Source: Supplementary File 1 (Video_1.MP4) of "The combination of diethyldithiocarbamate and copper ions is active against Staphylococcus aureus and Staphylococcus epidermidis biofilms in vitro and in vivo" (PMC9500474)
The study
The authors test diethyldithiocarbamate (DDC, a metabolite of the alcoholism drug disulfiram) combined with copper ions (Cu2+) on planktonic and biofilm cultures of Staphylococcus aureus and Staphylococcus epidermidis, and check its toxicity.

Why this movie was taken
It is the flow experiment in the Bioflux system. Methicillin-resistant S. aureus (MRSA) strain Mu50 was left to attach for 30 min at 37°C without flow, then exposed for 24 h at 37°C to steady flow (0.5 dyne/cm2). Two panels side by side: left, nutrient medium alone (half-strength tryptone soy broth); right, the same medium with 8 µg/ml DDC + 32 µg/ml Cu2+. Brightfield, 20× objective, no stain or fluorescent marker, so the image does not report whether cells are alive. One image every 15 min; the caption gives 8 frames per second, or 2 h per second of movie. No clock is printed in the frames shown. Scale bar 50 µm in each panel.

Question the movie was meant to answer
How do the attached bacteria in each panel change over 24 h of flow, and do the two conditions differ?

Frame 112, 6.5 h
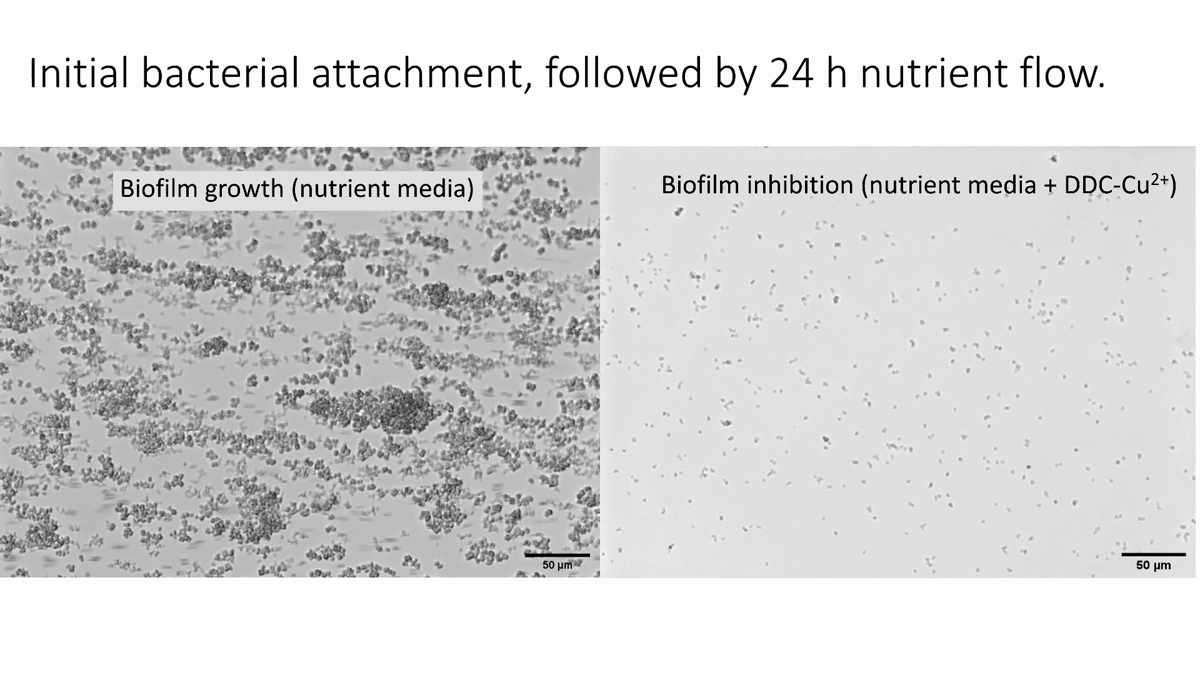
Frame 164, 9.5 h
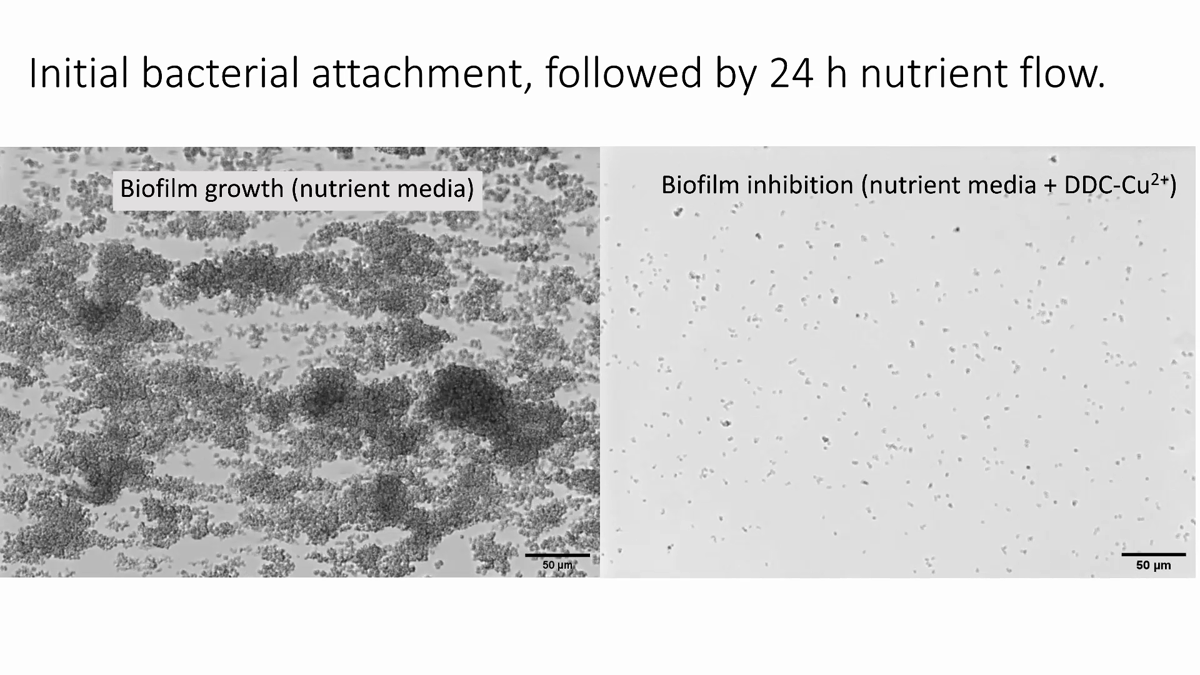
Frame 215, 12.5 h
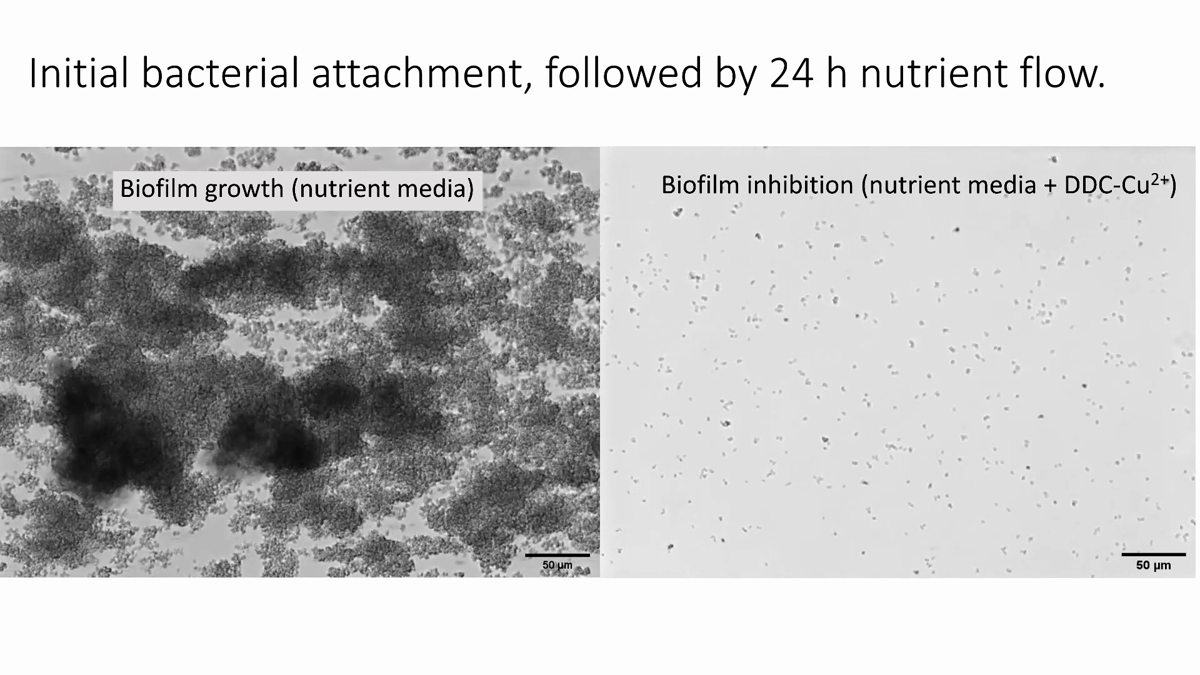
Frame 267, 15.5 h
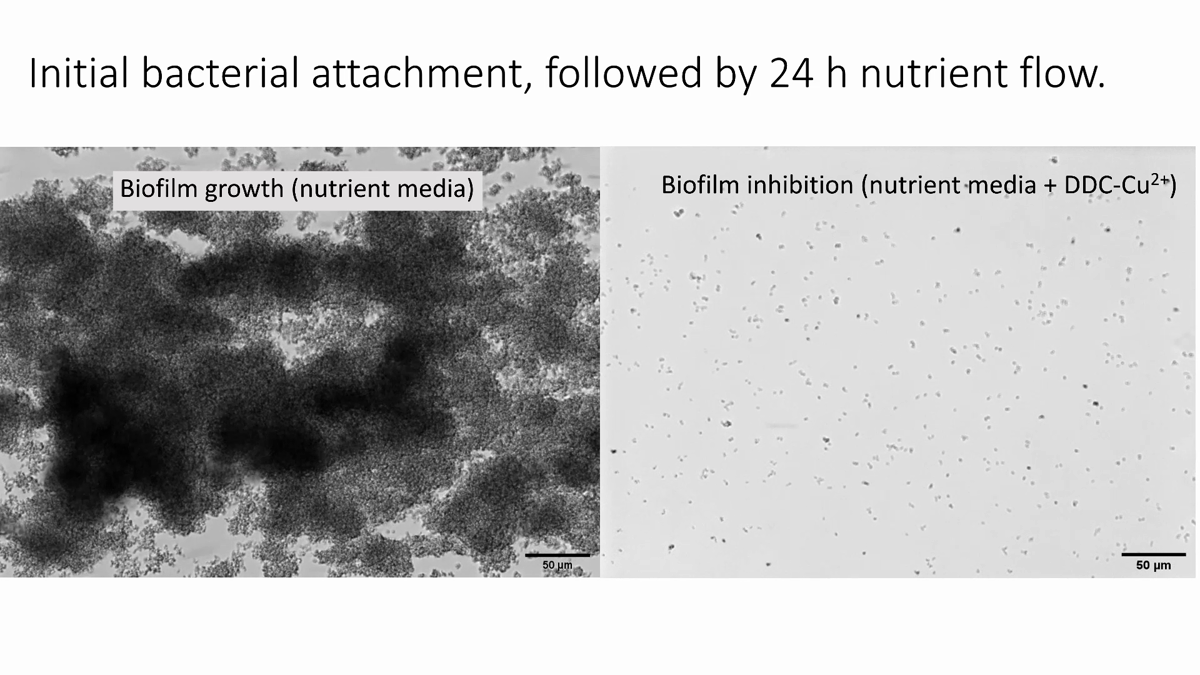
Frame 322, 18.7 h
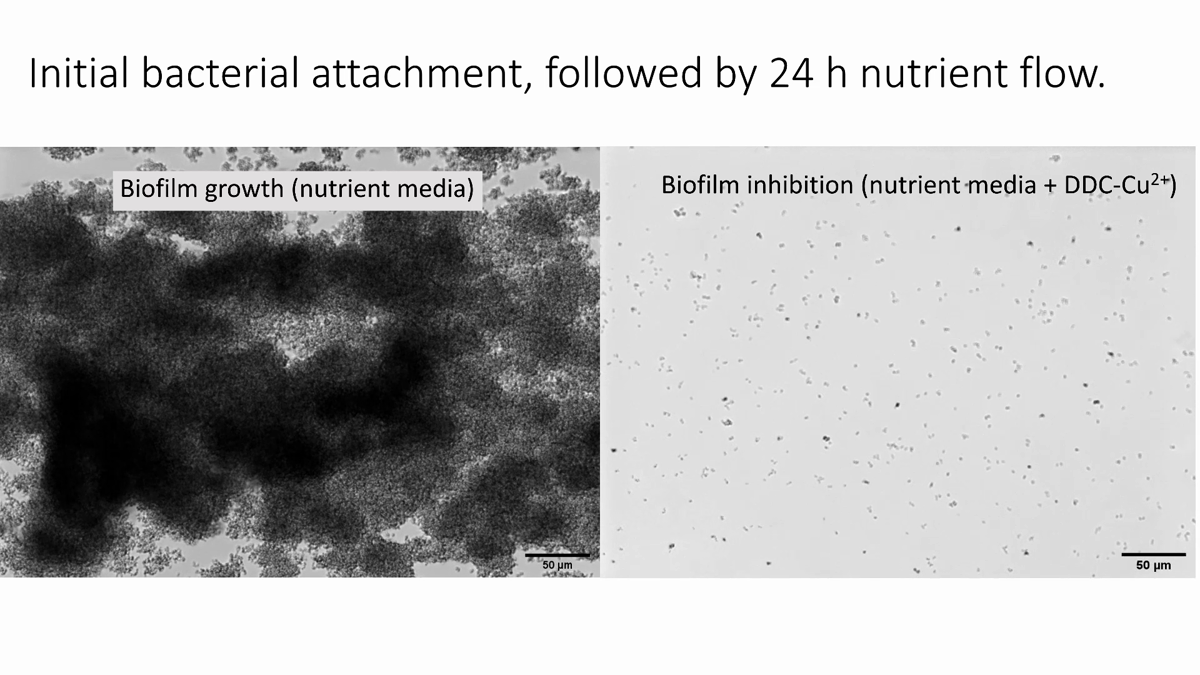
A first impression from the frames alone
Dark specks collect on treated founders rather than on bare surface. Seen: specks appear abruptly and stay. About 39 are present at 24 h, 34 touching founders, although founders and their surroundings occupy only about 8% of the surface. Inference: cells may nucleate the insoluble copper-DDC complex, bind preformed particles, or catch cell debris. Deposition on cells could concentrate copper exactly at the target and so be part of the drug action.

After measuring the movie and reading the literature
Drifting dark specks settle beside attached bacteria
In one drug-treated channel, 25 of 27 small dark bodies that came to rest for good did so against a bacterium already on the surface, while bodies seen passing over bare surface did not stay; what the bodies are made of cannot be told from this movie.

Untested, and needed for anything beyond position: beads, cell-free treated medium, single-agent or killed-cell channels, composition, a second run. What follows is one field of one run.

In the treated channel the attached cocci form a nearly fixed map: none of 331 founders is gone at 24 h and only two objects then lie where no founder had been. Onto this map dark bodies arrive from about 5 h. After removing repeated frames and jitter I count 27 lasting arrivals, each within one 15-min step. Of these, 25/27 touch a cell seen beforehand, against 2.7 expected. Shifting the whole pattern gives the same answer, 21/23 against 2.6. The observation is real.

The movie holds a partial control. Twenty-two bodies are seen in one image only, mostly stretched along the flow, and 17 lie over bare surface. Lasting and passing bodies differ in contact with cells, 25/27 against 5/22 (p=6e-7). Some passing bodies may travel above the floor. Their focus width matches the lasting ones and the rounder ones alone still differ (2/7, p=0.001), but the roundest four do not clearly (2/4, p=0.07). Also against a strict rule, a lower threshold adds eight faint changes of which only four touch, 29/35 overall.

So most bodies come ready-made from the flow and are retained at cells. Growth of a deposit on the cell, or darkening of the cell itself, is unlikely as the main route, because arrivals take one step and 16/25 speck centres sit beside the founder centre; the other nine cannot be judged singly. A bias to the probable downstream side (19/25, p=0.015) is exploratory. Adhesion and shelter from flow cannot be separated.

Identity is open. The same group later wrote that Cu(DDC)2 precipitates and sediments onto biofilm, and the precipitate is dark brown. But some bodies look like small groups of cocci, small cell objects in the untreated panel reach similar contrast, and only 4/27 exceed the darkest pixel of the first 16 treated images. I give drug precipitate slightly under one in two.

A role in drug action is not shown: at most 25 of about 331 founders gained a visible speck, yet founder numbers do not rise in the field.

The source paper shows the specks in Figure 4 but does not discuss them. Precipitation onto biofilm is known in static wells; in a limited search I found no count of cell-selective retention under flow. That count is what remains new.

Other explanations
1) Clumps of bacteria, dead or alive, from upstream, held by cell-cell adhesion: about 40%. For: cocci-like shapes; small cell objects in the untreated panel reach similar relative contrast within the first hour (10-25 below -0.4), so darkness does not prove mineral. Against: no founder leaves this field (0/331), so the clumps must come from elsewhere; panel display scaling differs.
2) Cell debris or dust from medium: about 15%. Nothing measured separates it.
3) Precipitate nucleating and growing on cells: under 5% as main route; one-step arrival and visible passing bodies argue against, but growth faster than 15 min is not excluded event by event.
4) Founder darkening in place (focus, shrinkage, copper uptake): under 5% as main route; 16/25 speck centres are 2 px or more from the founder centre, but 9/25 are closer, so single cases remain possible.
5) Chance, jitter, compression: very unlikely.
6) Speck capture as part of drug action: untested. At most 25 of about 331 founders gained a visible speck, yet founder numbers do not rise in the field, so visible specks are not needed for inhibition. Unseen smaller particles are not excluded.

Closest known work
Nearest, opened: PMC10238467 (same group, 2023) states that Cu(DDC)2 precipitates on mixing, sediments to the well bottom and can interact with biofilm. Same: insoluble drug reaching staphylococcal biofilm. Left as new: under flow, lasting rest at attached cells rather than bare surface, counted per event (25/27) with passing bodies as comparison, and only if the bodies are drug. Opened: PMC4824478, DDC plus copper gives an insoluble dark brown precipitate, no bacteria. Opened: PMC8388712, S. aureus aggregates seed biofilm in flow cells, attachment static, no capture on single founders. Abstract only: PMC9409529, colloidal ribosomes attach to bacterial surfaces at nanometre scale; PMC2761602, SasC and S. aureus aggregation.

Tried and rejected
First event list of 40 held false events from vertical jitter near 16.6 h; removed by re-registration. Darkness as proof of mineral: rejected. Counting passing bodies in the control: rejected, over 300 hits from growth and wobbling cells. Drift after landing as a flow gauge: uninformative, mean +0.1 px. Earlier statement of body size as 1.5-4 um corrected to 2.7-5.8 um after measuring; earlier remark that neighbours do not darken was not measured and is dropped.

